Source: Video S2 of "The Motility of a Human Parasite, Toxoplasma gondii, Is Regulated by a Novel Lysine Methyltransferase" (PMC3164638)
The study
The authors examine AKMT, a lysine methyltransferase of the human parasite Toxoplasma gondii, by deleting its gene and comparing parasites with and without it through the cycle of host cell invasion, replication inside a vacuole, and exit (egress).

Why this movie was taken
It follows infected cultures with no drug added to trigger egress. Parasites were grown for about 40 h in human foreskin fibroblasts (HFF) and filmed live at 37°C. The images are label-free transmitted light and look like DIC, though the caption does not name the mode; there are no fluorescent markers. Three separate recordings are side by side: left, loxp_akmt knockin (parental line, has AKMT); middle, Δakmt (AKMT deleted); right, flag-akmt complement (deletion line with FLAG-tagged AKMT put back). Frames are 90 s apart; the printed clock (h:mm:ss) runs from -0:25:30 to 0:10:30. Zero is an event the authors chose in each recording to line up the panels. Scale bar 15 µm.

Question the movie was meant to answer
What do the parasites and their host cells do over time without an added trigger, and does this differ among the three lines?

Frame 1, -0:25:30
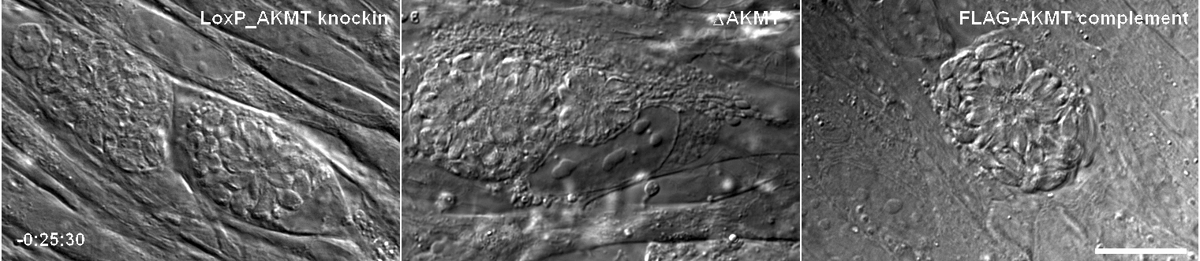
Toxoplasma tachyzoites live inside a parasitophorous vacuole, a membrane compartment within the host fibroblast, where they divide by building two daughters inside each mother. In earlier work on this parasite, egress begins with a calcium rise in the parasite. Micronemes then secrete adhesins and a pore-forming protein that weakens the vacuole membrane, the conoid extends, and actin-myosin gliding drives parasites out through the host cell. AKMT is known to sit at the apical end and is a candidate regulator of the switch to motility. With no drug added, these recordings ask whether each line makes that switch itself, and what happens to host cells if it does not.

All three lines are still intracellular after about 40 h. Two swollen vacuoles packed with parasites fill the knockin field, and the complement parasites form a rosette, apparently radiating from a common centre as progeny that have stayed together. The Δakmt parasites also fill a large vacuole, so losing AKMT has not prevented substantial replication. It lies against what is probably the host nucleus, a smooth oval containing nucleolus-like bodies, and the surrounding cytoplasm is granular but the cell still looks spread. One frame cannot show motility, but no vacuole has visibly dispersed.

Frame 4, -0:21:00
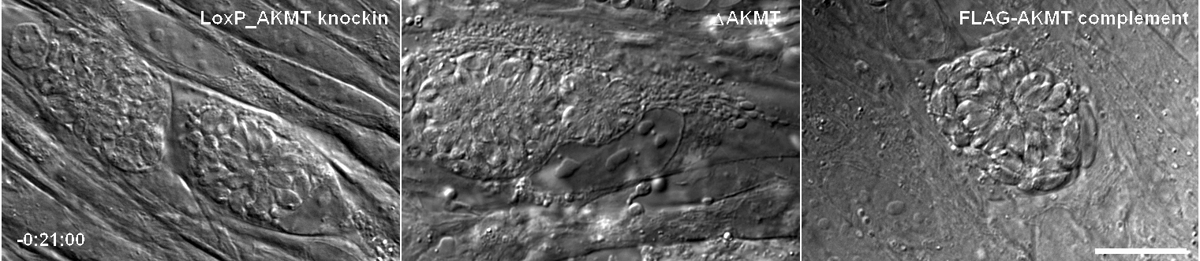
All three lines remain in the intracellular phase, with no sign over these 4.5 minutes that any parasites have switched to motility. Knockin and complement parasites keep their places in the packed vacuoles, and the complement rosette holds its radial order. A crescent-shaped body along its edge, probably a peripheral parasite, looks clearer but has not left, so a focus shift could explain it. Gliding tachyzoites typically cover micrometres within seconds, so sustained gliding should have scrambled these arrangements even at 90 s sampling.

The host cells still appear functional. Small granules around the complement vacuole change position between frames, consistent with continuing organelle transport, while the Δakmt host keeps its nuclear outline and spread shape. Staying inside therefore does not yet distinguish the mutant: parasites with AKMT are quiet too. The Δakmt mass has a notch, so the "large vacuole" noted earlier may be two adjoining ones.

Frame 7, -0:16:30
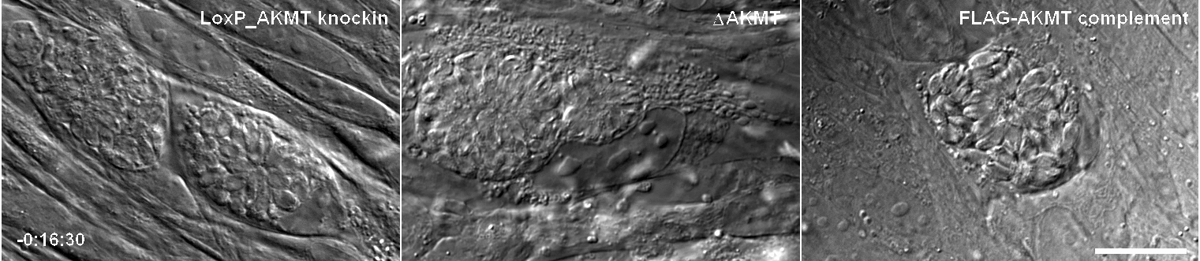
All three lines are still in the intracellular phase, and no vacuole has lost its boundary or released a parasite. The knockin parasites keep their packing, including a rosette in the vacuole next to the smooth host region. The complement rosette looks less regular by the end, with its radial centre harder to follow. Because its outline holds and no parasite leaves, a change of focal plane or small passive shifts explain this better than the onset of gliding.

The Δakmt parasites now appear as two lobes separated by a curved border, supporting two adjoining vacuoles. Granules beside them rearrange while the nucleus keeps its shape, so the host probably still transports organelles. The complement host keeps its straight fibres, probably stress fibres, and fine threads, perhaps mitochondria or ER, come into view.

The crescent I called a peripheral parasite is about 11 µm long, smooth and stationary. Tachyzoites are usually about 7 µm, so it is more likely a compressed host nucleus or the vacuole's margin.

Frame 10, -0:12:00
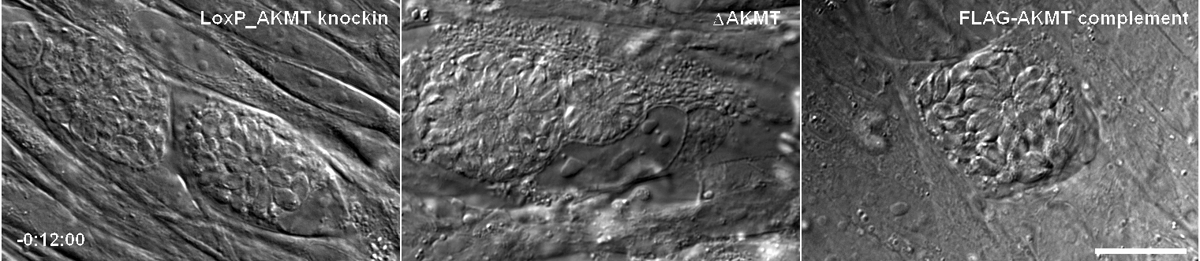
All three lines are still held in the pre-egress state. Every vacuole keeps its boundary, and parasites with or without AKMT remain packed as they were. The complement parasites again point clearly toward a common centre, so the irregularity I noted earlier was most likely a focus change rather than early motility. The smaller Δakmt lobe also shows a radial pattern, which supports its being a separate vacuole with its own rosette. In other work, sister tachyzoites stay joined at their posterior ends through a residual body, which would explain how this order lasts; that link cannot be resolved here.

The host cells are the more dynamic partner. In the complement host, fine threads, probably mitochondria or ER, rearrange between frames and granules shift around steadier fibres, so its cytoplasm is probably still active. A blurred body appears over this cell at the end, away from the vacuole. With the vacuole intact, it is more likely something drifting in than an escaped parasite.

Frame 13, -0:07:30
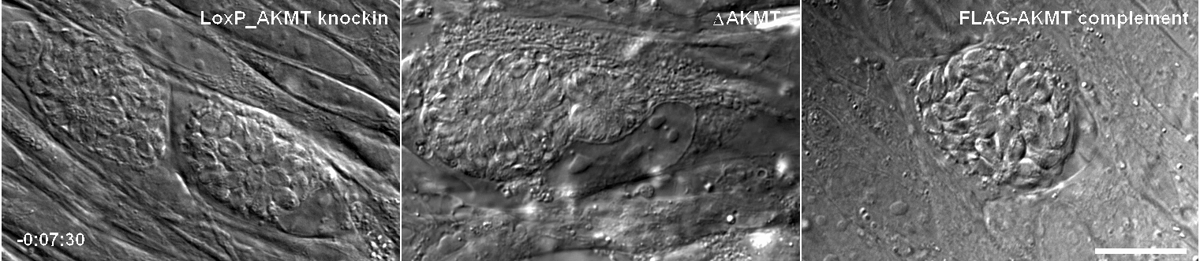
The knockin and Δakmt parasites remain quiescent, holding their packing and vacuole borders, and the Δakmt host nucleus keeps its nucleolus-like bodies. The complement vacuole changes most, though it releases no parasites. Since the start it has slid about 2 µm away from the crescent while most structures in the surrounding cells stayed closer to their places, opening a widening smooth gap. Its parasites still surround a common centre, but those near the crescent lie more along the edge than pointing outward, and the mass looks rounder. At roughly 0.1 µm per minute the slide is far too slow for gliding, so the host cell is probably carrying the vacuole as it reshapes, with some contribution from focus. Early motility is unlikely, because gliding parasites would probably have disrupted the rosette within one frame interval.

The crescent changes in width and texture along with this gap, which makes a compressed nucleus less convincing and favours host cytoplasm or the vacuole's margin. The blurred body over the complement host is gone by the next frame, supporting drifting material. Granules there still shift beside persistent fibres, so the host shows no sign of collapse.

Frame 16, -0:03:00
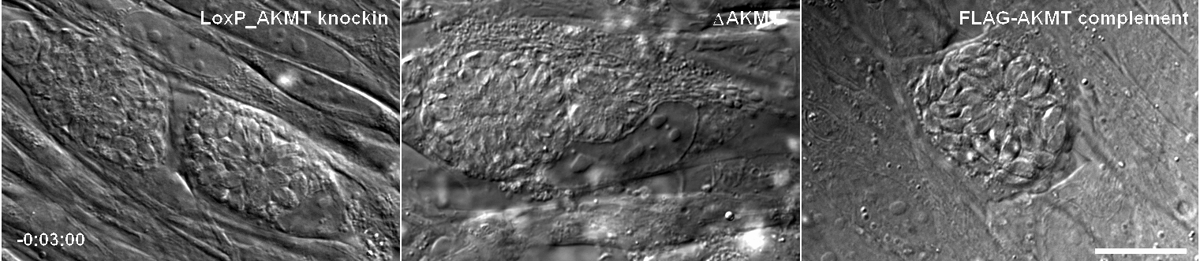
All three lines remain intracellular three minutes before the authors' zero. No vacuole has opened, and parasites with AKMT look no more active than those without it. If zero marks egress, which is a guess, the switch to motility must be abrupt. In earlier work, the calcium rise and microneme secretion precede exit by seconds to a few minutes, and label-free images would not show them directly.

The complement parasites again radiate clearly from a common centre, while those at the rim facing the crescent still lie along the edge. Their vacuole has kept sliding away from that side and is now about 3 µm from where it began, so slow, passive carriage by the host explains the gap better than focus alone. Rosette order also becomes clearer in the knockin vacuole beside the smooth host region.

The Δakmt host nucleus keeps its envelope and nucleolus-like bodies, while granules and a vesicle along its lower margin rearrange, so this host is probably still functional. A border running from the complement vacuole sharpens and the area beyond it darkens, perhaps a host cell edge shifting or thickening, but the vacuole's outline holds.

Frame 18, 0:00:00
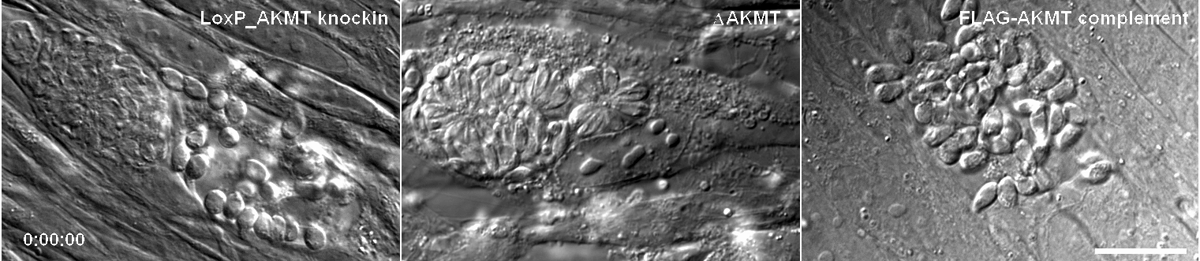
Parasites with AKMT have made the switch to egress, while those without it remain in place although their host cell appears to have failed. Within one 90 s interval, one knockin vacuole breaks open and its parasites separate, and the complement rosette breaks apart with several parasites beyond its former edge. Both were still packed at -0:01:30, so the switch is abrupt. The neighbouring knockin vacuole stays intact, so the trigger is local to a vacuole or its host cell.

The Δakmt parasites become sharply outlined but keep their rosettes, confirming a separate rosette in the smaller lobe; a third group at the edge of the view also stays in place. Their host's thread-like organelles have become round vesicles, its nucleoli stand out, and its nuclear envelope turns beaded but can still be traced. Loss of host membrane integrity, with leakage of cytosol and organelle swelling, would explain this and the parasites' higher contrast, though focus may contribute. Lysis without dispersal suggests AKMT is needed to activate motility, rather than for the host cell to break down; in other work, ionophore-treated Δakmt parasites also lyse their host yet stay almost paralysed (PMC9436145). Zero therefore probably marks host or vacuole rupture, not parasite exit itself.

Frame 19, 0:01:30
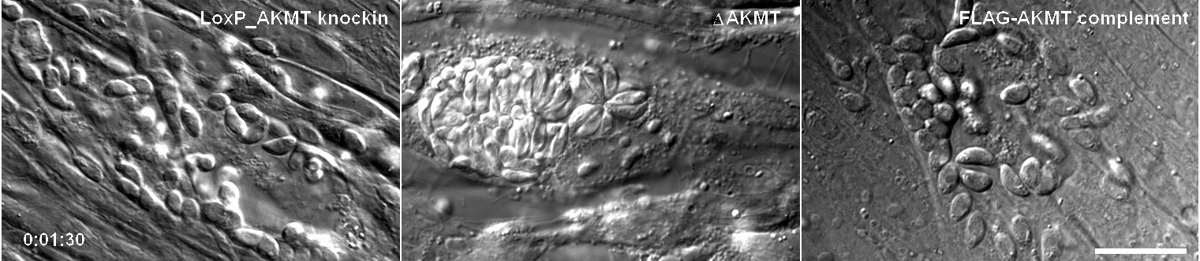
Parasites with AKMT are now actively dispersing, while the Δakmt parasites stay put in a host that is falling apart. The second knockin vacuole, packed at zero, has broken open and largely emptied within 90 s, and its tachyzoites are strung out between the elongated host fibroblasts. The complement parasites have spread well beyond their rosette, leaving a granular area where it stood. Movement this fast fits gliding, though tracks cannot be followed at this sampling. My inference that the trigger was local to one vacuole now looks too strong, because the knockin vacuoles opened only slightly apart. A shared host may have failed, but a straight, strand-like border runs between the two vacuoles, so they may instead occupy neighbouring cells. In other work, a drop in external potassium, as would follow host rupture, triggers microneme secretion (PMC4223073).

Most Δakmt parasites keep their neighbours and fan-like order, but gaps between them widen and their outlines sharpen further. Their vacuole has probably become leaky, diluting the material around them. The host nucleus, still smooth at zero, turns granular and its profile draws in, consistent with a dying cell. Loosening without dispersal strengthens the case that these parasites lack effective motility, rather than being held by an intact host.

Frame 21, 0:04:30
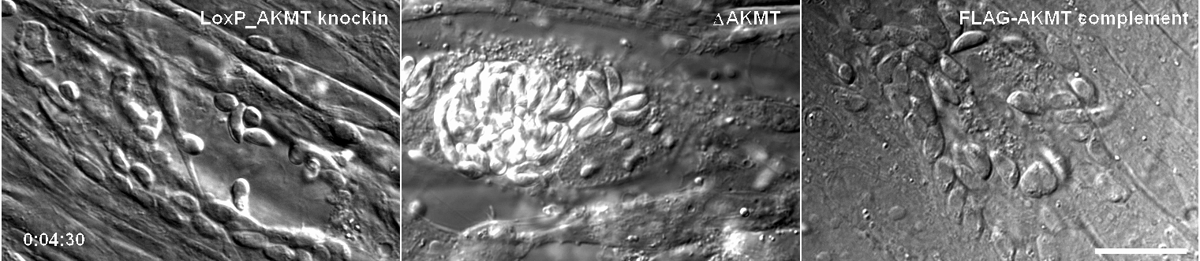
The parasites with AKMT are finishing dispersal, while the Δakmt parasites remain trapped in the remains of their host more than four minutes after it failed. Knockin tachyzoites keep changing position and fewer occupy the vacated area. Complement parasites move less: several beside the old vacuole site barely shift, and others now look flatter. Some have probably stopped gliding, and a few may be entering neighbouring cells, though no invasion can be resolved.

The small Δakmt rosette keeps almost every parasite in place. In the larger lobe, fan-like order begins to break down away from the small rosette and the mass draws in slightly, so the loosening I described earlier did not continue as steady spreading. Passive collapse or piling up in depth could cause this, but weak, unproductive movement is also possible. The host nucleus stays granular, with a beaded outline and prominent nucleoli, so it has condensed rather than dissolved. Host death alone has not freed these parasites, consistent with AKMT's role in activating motility.

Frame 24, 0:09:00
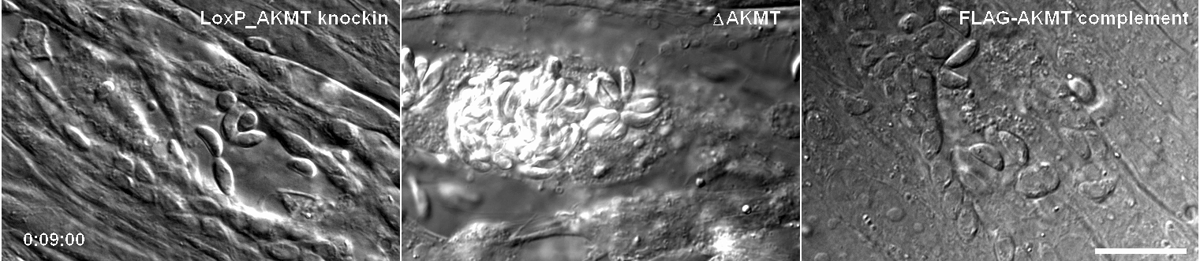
The knockin parasites are still relocating but more slowly, the complement parasites have largely settled, and the Δakmt parasites remain clustered nine minutes after their host failed. In the open area between fibroblasts, knockin tachyzoites change position and orientation from frame to frame, yet several stay as neighbours; beside them the granular remnant of a host cell has pulled together. Many complement parasites keep their places while their outlines become flatter and fainter, as expected if some have entered cells or lie beneath them, though focus alone could do this.

The small Δakmt rosette still holds its petal-like order. The larger mass, this rosette and the host nucleus shift together by about 2 µm relative to neighbouring cells, which suggests the whole host remnant is retracting or sliding and carrying the parasites. Individual parasites in the larger mass still rearrange, and one now juts out from its upper edge. Two spindle-shaped, parasite-sized bodies appear in the gap beside the host at the end, one out of focus, and a third enters at the opposite side of the view. Arrival from both sides makes drift from other ruptured vacuoles likely, although some may have been shed from this mass; no exit path is visible. Failure to disperse therefore need not mean complete immobility or that none gets free.

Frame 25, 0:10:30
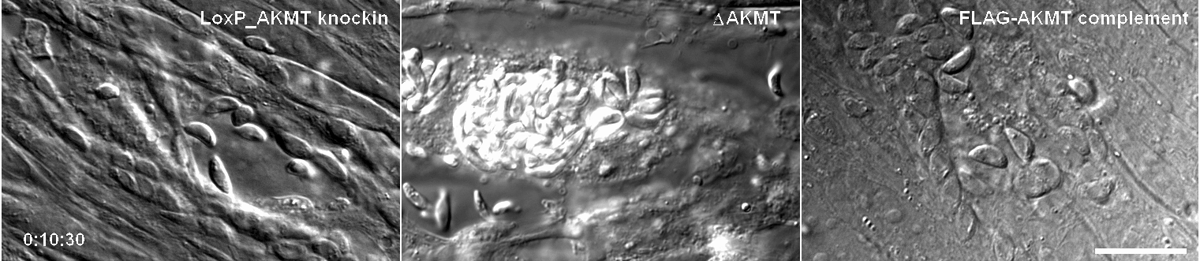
The Δakmt parasites still have not dispersed more than ten minutes after their host failed. The small rosette keeps most of its petals in place, but the pair facing the larger mass closes into a rounded loop, and the larger mass remains compact. Along its lower edge, two rounded parasite profiles give way to one lying lengthwise, so individual parasites still shift or turn, passively or through weak motility. The parasite that jutted from the upper edge is still attached there.

Four loose, parasite-sized bodies about 5 to 6 µm long now lie in the gap beside this host, and the one that was entering at the opposite side is now fully in view. The mass has not shrunk enough to suggest a large loss and no exit path is seen, so drift from other ruptured vacuoles is likely, though a few may have detached from this one.

Knockin parasites are still motile: their close group has rearranged into a looser chain, while one parasite nearby holds its place. Complement parasites barely move, consistent with their having settled. Because restoring AKMT restored rapid dispersal, its loss probably explains the failure to activate effective motility after host breakdown, although only one recording represents each line.

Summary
Toxoplasma tachyzoites multiply inside a vacuole in the host cell, then switch to motility and leave; in other work, calcium signalling, microneme secretion and actin-myosin gliding drive this exit. From -0:25:30 to -0:01:30 all three lines stayed packed in bounded vacuoles, often as rosettes, while host granules kept moving; the complement vacuole slid only about 3 µm, probably carried by its host. At 0:00:00 one knockin vacuole opened and the complement rosette broke apart; by 0:01:30 the second knockin vacuole had largely emptied and the complement parasites had spread well beyond their rosette. The knockin parasites were still relocating at 0:10:30, whereas the complement parasites had mostly settled, some perhaps inside or beneath neighbouring cells. The Δakmt host also changed abruptly: at zero its thread-like organelles became round vesicles and its parasites stood out sharply, and by 0:01:30 its nucleus had turned granular, probably because its membranes failed. Those parasites shifted locally but stayed clustered for ten minutes, carried a few micrometres with the host remnant. The likeliest reading is that AKMT is needed to activate effective motility, not for replication to large numbers or for host breakdown.

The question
Without an added trigger, parasites with AKMT leave abruptly and disperse within one or two 90 s frame intervals, while Δakmt parasites remain clustered in a collapsed host. The frames at -0:03:00 show all lines still packed; 0:00:00 and 0:01:30 show the divergence; 0:04:30 and 0:10:30 show that it persists. Dispersal in the complement ties the defect to AKMT. The movie answers clearly for these recordings, but only partly for the lines in general, because there is one recording per line and zero was chosen by the authors. The same contrast in the paper's ionophore movie, where Δakmt parasites also stay together in a granular host, supports it. This movie does not show the cause of host breakdown, calcium signals, secretion or invasion, the source of the loose parasites near the Δakmt host is unseen, and 90 s sampling cannot separate weak motility from passive movement.

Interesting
1. The two knockin vacuoles opened within about 90 s of each other. They may share a host whose rupture triggered both, or lie in neighbouring cells, as the straight border between them hints, with a signal spreading across. Moderately sure of the near-synchrony, unsure of the cause. Test with a host membrane marker, a parasite calcium sensor and second-scale imaging.

2. The Δakmt host broke down without parasite dispersal, and the parasites' sharper contrast suggests a leaky vacuole. In other work, ionophore-treated Δakmt parasites still lyse their host (PMC9436145), so lytic secretion may also persist here without a drug, or the parasite load may simply have burst the host. Fairly sure of the breakdown, unsure of the mechanism. Test with vacuole-targeted fluorescent protein, dye entry and perforin-like protein 1 deletion.

3. The small Δakmt rosette kept almost all its petals until the last frame while parasites in the larger mass rearranged. Residual-body links may hold the rosette, with weak motility or passive collapse moving the others. Low confidence. Test by labelling residual-body actin, tracking at high speed, and adding cytochalasin D.

